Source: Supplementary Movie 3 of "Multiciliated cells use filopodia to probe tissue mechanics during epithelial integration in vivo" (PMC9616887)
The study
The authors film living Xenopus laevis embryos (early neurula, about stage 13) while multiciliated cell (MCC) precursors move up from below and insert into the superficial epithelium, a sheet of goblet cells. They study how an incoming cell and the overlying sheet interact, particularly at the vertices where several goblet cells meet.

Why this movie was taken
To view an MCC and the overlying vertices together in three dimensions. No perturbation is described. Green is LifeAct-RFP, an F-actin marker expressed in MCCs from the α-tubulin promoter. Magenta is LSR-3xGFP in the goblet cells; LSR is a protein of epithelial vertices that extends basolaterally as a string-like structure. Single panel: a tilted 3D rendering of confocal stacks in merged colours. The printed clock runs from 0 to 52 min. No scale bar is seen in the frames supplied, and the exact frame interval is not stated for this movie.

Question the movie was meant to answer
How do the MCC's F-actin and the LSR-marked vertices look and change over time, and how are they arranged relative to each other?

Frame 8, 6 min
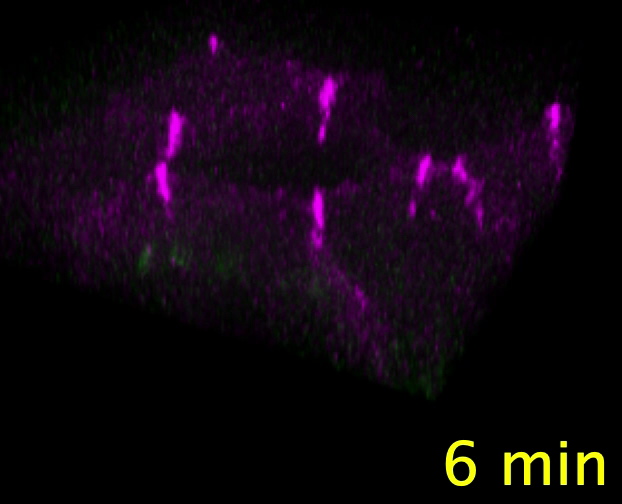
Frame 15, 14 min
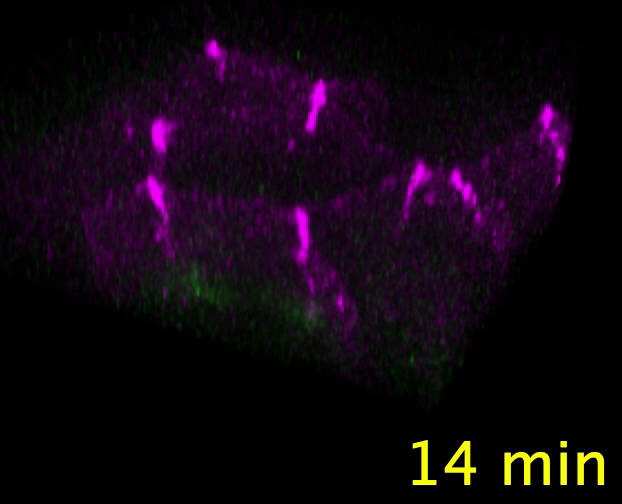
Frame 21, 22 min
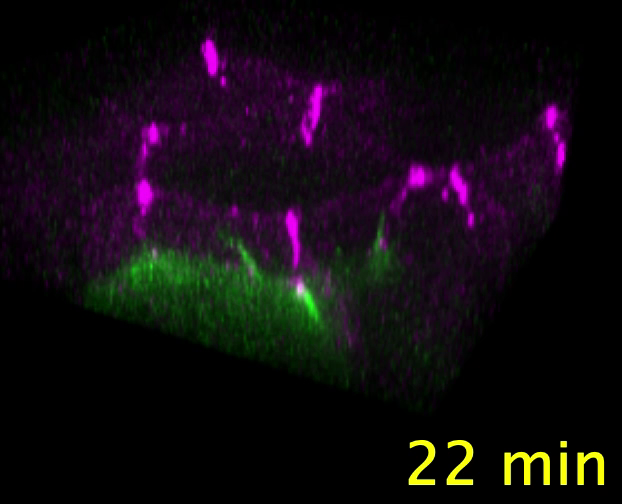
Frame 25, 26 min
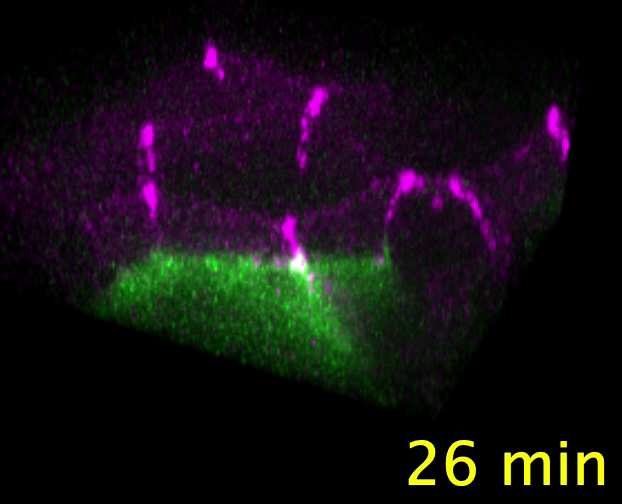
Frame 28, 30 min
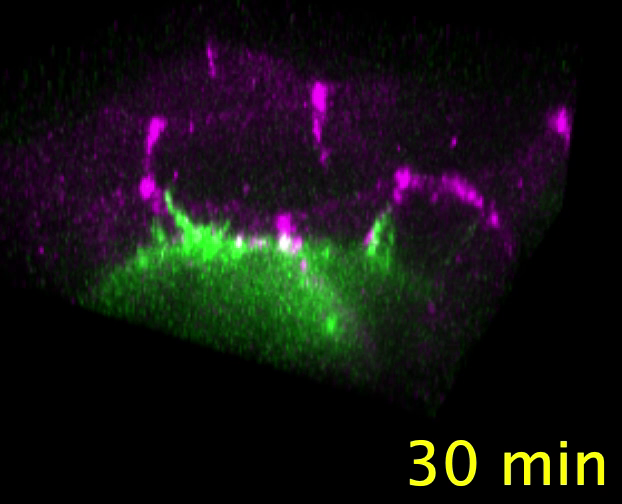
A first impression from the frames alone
The long LSR tail seems to split into two strands where the MCC first grips it, before the dome appears. Frames: at 0-4 min the deep tail is largely one path. At 10 min a straight strand lines up with the F-actin streak while a second, diffuse LSR strand lies beside it. At 14 min two tails, one beaded, diverge below the head, and F-actin sits at the end of the straighter one. Inference: the MCC may be wedging between goblet cells and opening the vertex from its basal end, or drawing one strand out of a shared string. Basal splitting before apical change would be a useful early step in insertion. The strands are faint and deep, so scatter is a real concern.

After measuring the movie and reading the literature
A "splitting" vertex string is probably two overlapping structures
In one cell, a string at a corner between skin cells seems to fork where a rising ciliated cell first touches it, but one arm was already there before and the paper's side view, apparently of the same cell, shows mostly a single string, so overlap in the tilted view is the likeliest, unproven, cause.

Multiciliated cell precursors in frog skin send actin filopodia up to corners where goblet cells meet. LSR marks each corner as a string. The first reader saw the deep end of one string divide as a precursor first touched it, and proposed that the cell opens the corner from below. The deciding test, slicing the original stack across the string, cannot be run on a rendered movie, so the cause stays inferred.

What is seen, at one vertex: two LSR arms in three of four distinct images of the window (12, 14 and 18 min; not 10 min), 15-36 pixels apart and well above background. The 16 min picture repeats 14 min. At 10 min the straight arm is mostly F-actin.

The oblique arm is older than the grip. It is the long tail of 0-6 min, and at 0 min an actin streak already leaves it at its bend. It swings or shortens before 10 min. Two arms recur at 22-26 min but not at 20 or 28 min, so there is no steady widening. Against my reading, the straight LSR arm is first measured at 12 min, after contact.

Other views favour one string. The paper's XZ panel at 10 min shows a single string ending in actin. Movie 13, which by its shapes appears to be this cell from the side, has two-peak rows in 0-3 of 17 depths at 2-18 min, against 8-14 of 17 where twin strings are visible. It is not perfectly single, and at 0 min, before the window, it has two arms. A previous version of this test failed its control and is discarded. In Movies 7 and 8, by eye, pulled strings lengthen as one strand.

The top view shows a faint LSR-positive two-cell junction leaving the corner towards the viewer, with the filopodium along its start. Projected on to the tilted frame it falls on the correct side but 15-40 pixels too high, with an error of 7-20 pixels.

I infer a projection overlap at about 60%, LSR drawn along the filopodium at about 20%, and true basal parting at about 12%. Figure 2b prints the two arms without comment; Supplementary Figures 2, 6 and 7 show pulling, retraction and rosettes, not this fork. Nothing in the passages or papers opened describes it. The claim of early basal opening is not supported, and it applies to one vertex only.

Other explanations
1. LSR drawn out along, or recruited to, the filopodium, the oblique arm being the original tail (about 20%). For: straight LSR arm appears at 12 min after actin contact at 8-10 min and ends at F-actin; source paper shows pulling and LSR at filopodia. Against: pulled strings in Movies 7 and 8 lengthen as one strand; LSR here is described as goblet-cell. It can coexist with the leading reading.
2. Real basal parting of the vertex by the MCC (about 12%). For: order in time (actin, fork, dome at 20 min). Against: old oblique arm; mostly single side view; two-peak rows absent at 20 and 28 min, so no steady widening.
3. Two close vertices with one string each (about 4%). For: the top vertex in Fig. 2a is double. Against: one apical head here.
4. Scatter or noise (about 4%). Against: peaks at z about 6-18 at the same place in three images. For: faint, deep, compressed rendering.

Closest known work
PMC9616887 (source; opened): nearest. Same recording; reports contact, pulling and elongation of LSR strings; does not describe the fork in passages read. What is left as new is only an unexplained two-arm appearance at one vertex.
PMC12274442 (opened at passages on vertices): MCCs anchor at high-order vertices, insertion needs calcium; no string geometry in the passages returned.
PMC6894751, PMC13741950, PMC9269875: abstract openings in search results only, not opened; Drosophila vertex adhesion and insect tricellular opening, no inserting cell.

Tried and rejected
Side-view test with flank-normalised threshold: failed its positive control, replaced by a check, which finds the twin strings. My first statement that Movie 13 had one peak at nearly all depths came from a coarser search and was too strong.
Matching Movie 13 to this movie by green intensity: r=0.93-0.95 at lags 0 and -2 min, but step changes correlate only 0.05-0.26, so not proof. Identity rests on matching mirrored shapes; clocks seem to differ by up to 2 min after the repeated image.
Ungripped vertices as controls: two tails at the top vertex at 46 min with G<20, and a third strand in the right pair at 10 min; confounded, since the top vertex is double and the pair is two vertices.
First junction projection replaced by; hand-assigned vertices remain a weakness.
Noise alone: unlikely.

